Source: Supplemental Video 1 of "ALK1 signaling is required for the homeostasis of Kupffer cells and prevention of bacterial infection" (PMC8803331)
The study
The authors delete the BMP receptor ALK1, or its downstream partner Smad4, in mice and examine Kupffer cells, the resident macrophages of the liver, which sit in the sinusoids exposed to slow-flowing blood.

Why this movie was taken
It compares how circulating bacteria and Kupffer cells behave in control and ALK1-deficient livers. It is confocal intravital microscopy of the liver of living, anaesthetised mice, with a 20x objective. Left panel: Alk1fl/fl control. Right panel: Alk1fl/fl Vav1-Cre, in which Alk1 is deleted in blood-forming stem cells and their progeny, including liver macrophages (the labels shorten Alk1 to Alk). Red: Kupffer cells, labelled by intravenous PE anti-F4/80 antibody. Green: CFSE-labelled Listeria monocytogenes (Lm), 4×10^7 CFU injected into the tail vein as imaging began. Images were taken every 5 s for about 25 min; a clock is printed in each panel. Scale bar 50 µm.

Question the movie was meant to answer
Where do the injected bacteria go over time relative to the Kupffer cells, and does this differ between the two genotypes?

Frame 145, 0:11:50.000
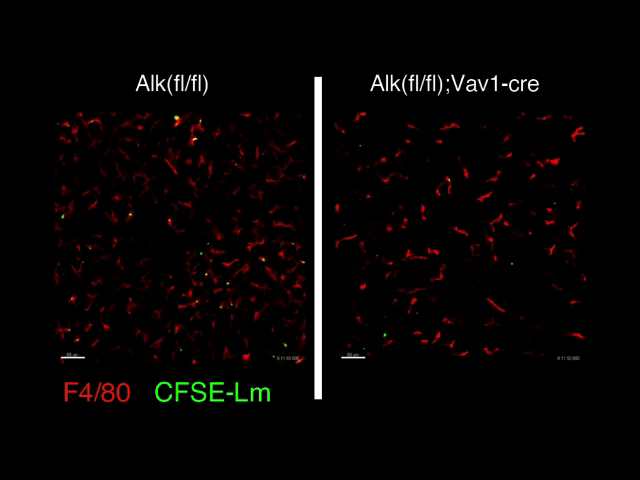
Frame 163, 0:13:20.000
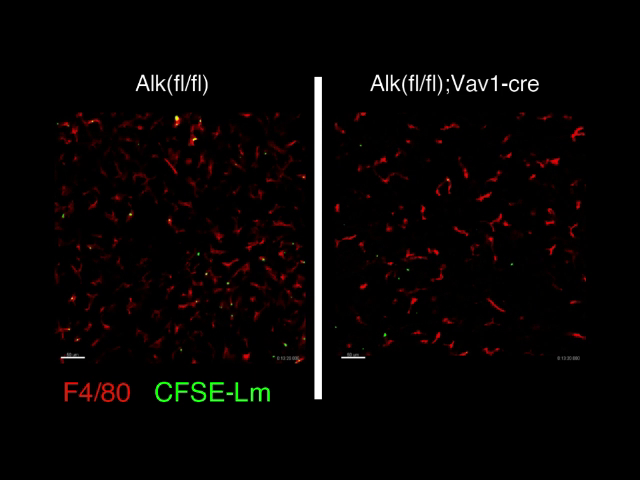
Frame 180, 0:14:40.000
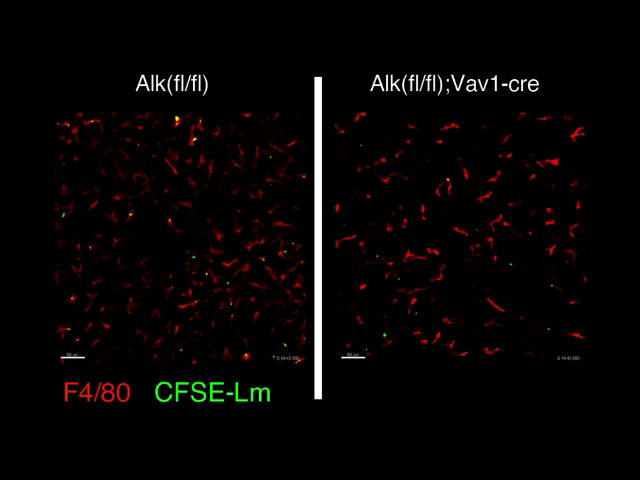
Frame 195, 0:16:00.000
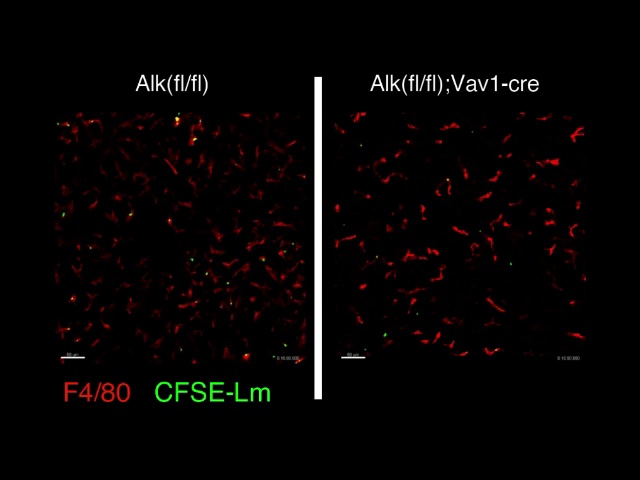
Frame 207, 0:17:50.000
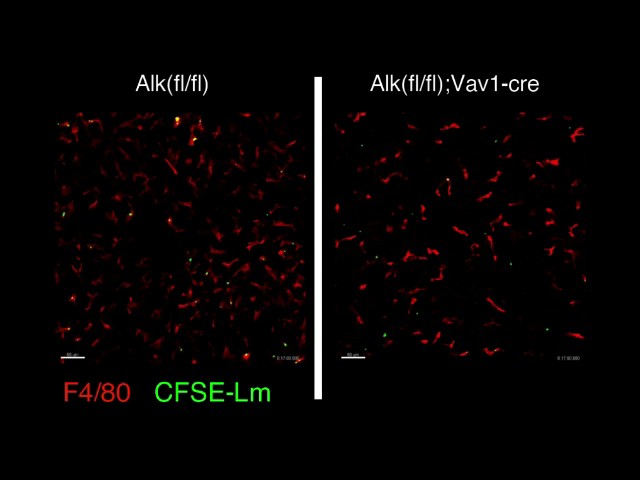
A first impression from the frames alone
A bacterium creeps steadily for minutes, so an unlabelled crawling leukocyte may be carrying it. Seen: a bright CFSE spot stops in a gap at about 11:30, drifts some 40 µm over about eight minutes in a nearly constant direction, and is lost by about 19:25, while Kupffer cells around it stay still, so tissue drift is excluded. The notes read this as a tether slipping under flow. Its mean speed, about 5 µm/min, also lies in the range known for leukocytes crawling inside vessels, and sinusoids contain patrolling neutrophils, monocytes and NKT cells that F4/80 marks poorly or not at all. Inference: the bacterium may be riding on, or inside, a crawling leukocyte. That would be a different clearance route from fixed Kupffer cell traps. Drift on a weak bond or with a platelet remains possible.

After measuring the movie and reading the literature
Bacteria creep along liver capillaries before letting go
In a living mouse liver, one injected bacterium (or small clump) inched about 40 micrometres in stops and starts over nearly eight minutes and then vanished within seconds; a slipping grip in moving blood fits this somewhat better than a ride on a crawling white blood cell, but neither blood flow nor white cells were labelled, so the cause is untested.

The two tests that would settle the cause, a plasma tracer for flow direction and labels for leukocytes and platelets, cannot be run on this movie. What follows is therefore a seen motion with an inferred cause.

Seen: in the control liver one CFSE spot is present in 93 of 93 frames (141-233) and travels 41 um in 7.7 min, about 5.3 um/min, nearly straight. Tissue around it shifts 0.4 um at most; two bacteria held on Kupffer cells move 0.2 and 2.3 um; another creeper in the field goes the other way. Drift is out.

Two details of the original description change. The motion is stop-and-go, not steady: pauses alternate with runs and two jumps above 3 um, with at most 1.9 um retreat. And the second half runs along a dim F4/80-positive process rather than an empty gap. Just before, a spot, probably the same one, hops leftward in the sense of the later creep; at the end it is gone within two frames, by detachment or by leaving focus.

A weak attachment that slips and fails fits this best (about 55%). Five of six measured creepers hardly retreat, and one of six passes from sub-micron steps to jumps of 6-11 um per frame in the same sense before lodging by a Kupffer cell. Evidence against: one of six meanders back 6.6 um, and the movie 3 creeper advances smoothly without a hop; one of three nearby transient pairs points the wrong way; and two simultaneous creepers do not step together. The first reader's leukocyte rests on speed alone, which does not discriminate. Microvascular patrolling monocytes are described as looping and flow-independent, unlike this track, but a dim cell would be invisible here. Carriage is unsupported, not excluded (about 22%). Guidance by a Kupffer-cell process (about 15%) has one suggestive example in the Alk1-Vav1 panel.

Creeping recurs: 14 of 241 long tracks move more than 8 um, but only five of the 14 were checked by eye, from both genotypes and all three movies; the movie 2 control has none. No rate difference is claimed.

The source paper counts captured bacteria and shows stills to 10 min; no passage or figure looked at reports creeping, though one further supplemental figure was not opened. The nearest opened result is Borrelia dragging on vessel walls, much faster and elsewhere. What is left is a slow Listeria example in liver sinusoids: a new case of a known kind.

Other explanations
1) On or in an unlabelled crawling leukocyte, about 22%. FOR: speed in the crawling range; pauses; the smooth movie 3 and meandering movie 2 spots would suit it. AGAINST: focal spot hardly retreats, while patrolling monocytes in microvessels are described as flow-independent and looping; sudden loss. Absence of a visible cell body is no evidence because the background is clipped; letting go of a bacterium would also look sudden.
2) Guided or pulled by a Kupffer-cell process, about 15%. FOR: second half follows a dim F4/80+ process; 1 of 5 inspected creepers (m1 Alk1-Vav1, frames 190-226, 31 um) reaches a Kupffer-cell tip as its dim process shortens. AGAINST for the focal spot: no visible process movement, early path lies off it, spot is lost, not engulfed.
3) Different bacteria linked, about 4%: position is continuous in 93 of 93 frames; the arrival hops are less certain.
4) Drift, <2% for this spot. In movie 2 the right panel looks changed by frame 300, so its late tracks are less safe.
About 2% other.

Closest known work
Nearest opened: PMC2542414, Borrelia tethering and 'dragging', creeping along vessel walls before release or arrest. Same: adhesion with slow displacement. Differs: spirochete, other vessels, far faster (100 um in 3-20 s). Left as new: only a minutes-long, about 5 um/min creep of Listeria in liver sinusoids, mechanism unknown. Also opened: PMC12705745, pneumococci tether to KCs in sinusoids or pass; passages read contain no slow creep. PMC8485030, patrolling monocyte and NKT crawling at comparable speed; passages read have no carried bacteria. PMC5958313, Listeria liver imaging of leukocytes; passages read have no early bacterial creep. PMC13722319, review of KC capture. All read by passages only. Not opened: PMC2408724, PMC9525399.

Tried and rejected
Drift: rejected for this spot. Shared flow pulses: uncorrelated steps (0.01; circular-shift p 0.52, short overlap), which gives no support to flow. Flow direction from transients: three pairs, one opposite, too few. Cell body or shadow: not testable on a clipped background. Low retreat as a general rule: failed in 1 of 6. Genotype comparison: dropped, because 9 of 14 automatic tracks were not inspected, some are slow shifts of bound spots, and the movie 3 long-track denominators include text or scale-bar detections (y about 367).

